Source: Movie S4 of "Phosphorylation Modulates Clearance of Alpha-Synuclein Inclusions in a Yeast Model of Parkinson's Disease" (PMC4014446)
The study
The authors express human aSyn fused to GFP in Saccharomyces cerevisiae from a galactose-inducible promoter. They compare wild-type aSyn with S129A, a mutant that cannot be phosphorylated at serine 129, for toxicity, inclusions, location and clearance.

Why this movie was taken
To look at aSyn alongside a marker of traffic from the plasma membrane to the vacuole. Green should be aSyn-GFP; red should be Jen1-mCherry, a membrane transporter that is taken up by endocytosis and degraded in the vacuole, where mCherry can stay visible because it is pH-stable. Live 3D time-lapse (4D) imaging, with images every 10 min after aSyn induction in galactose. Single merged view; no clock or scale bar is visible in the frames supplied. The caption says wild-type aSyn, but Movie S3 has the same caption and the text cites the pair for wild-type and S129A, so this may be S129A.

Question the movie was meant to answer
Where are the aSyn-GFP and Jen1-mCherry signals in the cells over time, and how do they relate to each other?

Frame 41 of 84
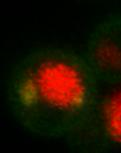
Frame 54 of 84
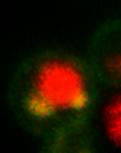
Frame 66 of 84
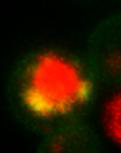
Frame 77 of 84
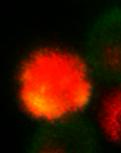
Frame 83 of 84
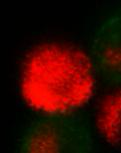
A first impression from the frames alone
Jen1-mCherry escapes its compartment in one step, well before aSyn-GFP is lost. Seen: the Jen1 area is bounded at frame 71, covers both bodies at frame 73 and fills most of the cell by 77. Most aSyn-GFP is gone only by frame 80. Neighbours keep their patterns, so a field-wide illumination fault is unlikely. Established: vacuoles are acidic and proteolytic, and GFP is more acid-sensitive than mCherry. Inference: vacuole membrane failure may precede loss of aSyn signal in a dying cell that carries perivacuolar aSyn bodies. The old vacuole does not visibly dim on spreading, but it is clipped, so red autofluorescence of a dying cell is a serious alternative.

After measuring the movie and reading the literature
Dying yeast cell: red vacuole marker fills cell
In one yeast cell carrying alpha-synuclein clumps, a red signal held mainly in the vacuole spreads through most of the cell just as the faint alpha-synuclein at the cell edge falls by more than half, while the bright clumps last two or three time points longer; this looks like a single cell-death event, seen in one cell only.

The tests that would settle this claim cannot be run here: there is no vacuole-membrane marker, viability dye, unclipped stack, or no-mCherry control. What follows rests on one event in one cell, with no repeat in the one comparable movie.

The central cell probably dies on camera. Its red vacuolar signal spreads through most of the cell, and the green alpha-synuclein then disappears. That much of the first reader's observation holds. Two parts need correction.

First, the spread is not a clean single step. The file has only 40 distinct stills, mostly shown twice. Red outside the vacuole was rising from about frame 62. Red area jumps at frames 71-73 by 17%, against a largest earlier rise of 14%, and 13% in Movie S3 without any spread. In the territory that becomes red the step is +66 against an earlier maximum of +24, but that region was chosen afterwards. Filling continues through frames 77-79.

Second, 'well before aSyn-GFP is lost' is true only of the bright bodies. These dip and recover at frames 73-75 (130, 92, 124) and fall mainly at frames 77-79 (86 to 34). The dim peripheral GFP drops from 16.4 to 6.7 on the left and 25.9 to 9.9 at the bottom left in the same interval as the red jump, while the neighbour's green is unchanged. The red disc is also smaller than the former green outline. Vacuole change and loss of cell integrity or shrinkage are simultaneous at this sampling, so no order can be claimed.

Death with spread of vacuolar mCherry is about 60% likely. Against it, 77% of old-vacuole pixels were already saturated, the vacuole does not dim at the spread, and total displayed red rises. Vacuole swelling is the main rival. Autofluorescence is weakened because green falls to near background and red later falls. Display effects do not readily explain lasting change in unclipped regions beside stable neighbours. In Movie S3, red stays in a round vacuole.

Fig 9B shows this same cell, labelled S129A, but stops at '310 min', apparently just before the spread. Its labels imply about 10 min per file frame, so the lag to body loss is roughly 30 or 60 min. The text says only that vesicle accumulation eventually leads to death. Fig S6 shows PI-positive S129A cells with faint inclusions.

Vacuole permeabilization in dying yeast is known. The nearest paper found none caused by synuclein. A role for synuclein or S129A is untested here. This is one instance of a known kind of event.

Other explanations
1. Vacuole swelling, or red endosome/vacuole growth, up to filling the projection, with no rupture (about 18%). For: red area grew from 1310 to 2799 px over f41-71, and clipping enlarges the apparent area. Against: simultaneous loss of peripheral GFP and then of all GFP; late central dimming.

2. Red autofluorescence of a dead cell (about 12%). For: summed displayed red rises at the event. Against: green falls to near background rather than rising, and red falls after f79. The ade2-1 strain can make red pigment; the paper says adenine was added for fluorescence work to avoid this, but the section read on the 4D movies does not itself state it. The lower-right cell is red with almost no green throughout; it may be dead, or may lack aSyn.

3. Display clipping, compression, or focus change as the main cause (about 7%). For: heavy clipping, a 2-4 px shift, and a body-green dip at f73 that recovers at f75. Against: previously unclipped regions change and stay changed; neighbour green is stable; in S3 a green rim stays visible beside a clipped red vacuole.

4. Ongoing Jen1-mCherry synthesis trapped in ER or endosomes, without vacuole failure (about 3%). For: the paper describes constitutive synthesis, and red rose from about f62. Against: the jump and the GFP loss coincide.

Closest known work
NEAREST, opened: PMC5491553 (passages): aSyn in yeast. Same: aSyn, yeast, a direct test of the vacuole membrane and Pep4-GFP release. Differs: it found NO aSyn-induced vacuolar membrane permeabilization or Pep4 release (it did find cytosolic acidification); S129A and single dying cells over time were not seen in the passages read. This counts against an aSyn-driven rupture here.

PMC8623074 (passages opened): a dye causes yeast vacuolar membrane permeabilization, CMAC dispersal and Pep4-EGFP release, without PI uptake. Same: vacuolar content reaching the cytosol during yeast death. Differs: drug-induced, no aSyn, plasma membrane preserved.

PMC3636263 (passages opened): internalised aSyn aggregates rupture lysosomes in neuronal lines. Differs: added aggregates, mammalian cells, vesicle-scale rupture.

PMC5550496 (abstract only): endo-lysosome rupture by aSyn in human cells.

PMC3365936 (Kim 2012): could not be opened; known only from citations.

LEFT AS NEW: one live sequence, in one probable S129A cell, of red filling together with peripheral GFP loss, followed by loss of the bodies.

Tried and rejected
Conservation of total red as a test of redistribution: rejected, 77% of the vacuole is clipped at f71. Log-gradient cell outline: too noisy, so a fixed green threshold and fixed annuli were used. Numerical matching of Fig 9B to frames: figure files are not available to scripts, so matched by eye. f73 drop in body green read as GFP loss: rejected, it recovers at f75. Duplicate frames as independent samples: rejected, only the 40 distinct stills were used. 'One clean step': rejected, the red was ramping and earlier steps reach +14%. Movies S1 and S2 as controls: lack Jen1-mCherry.

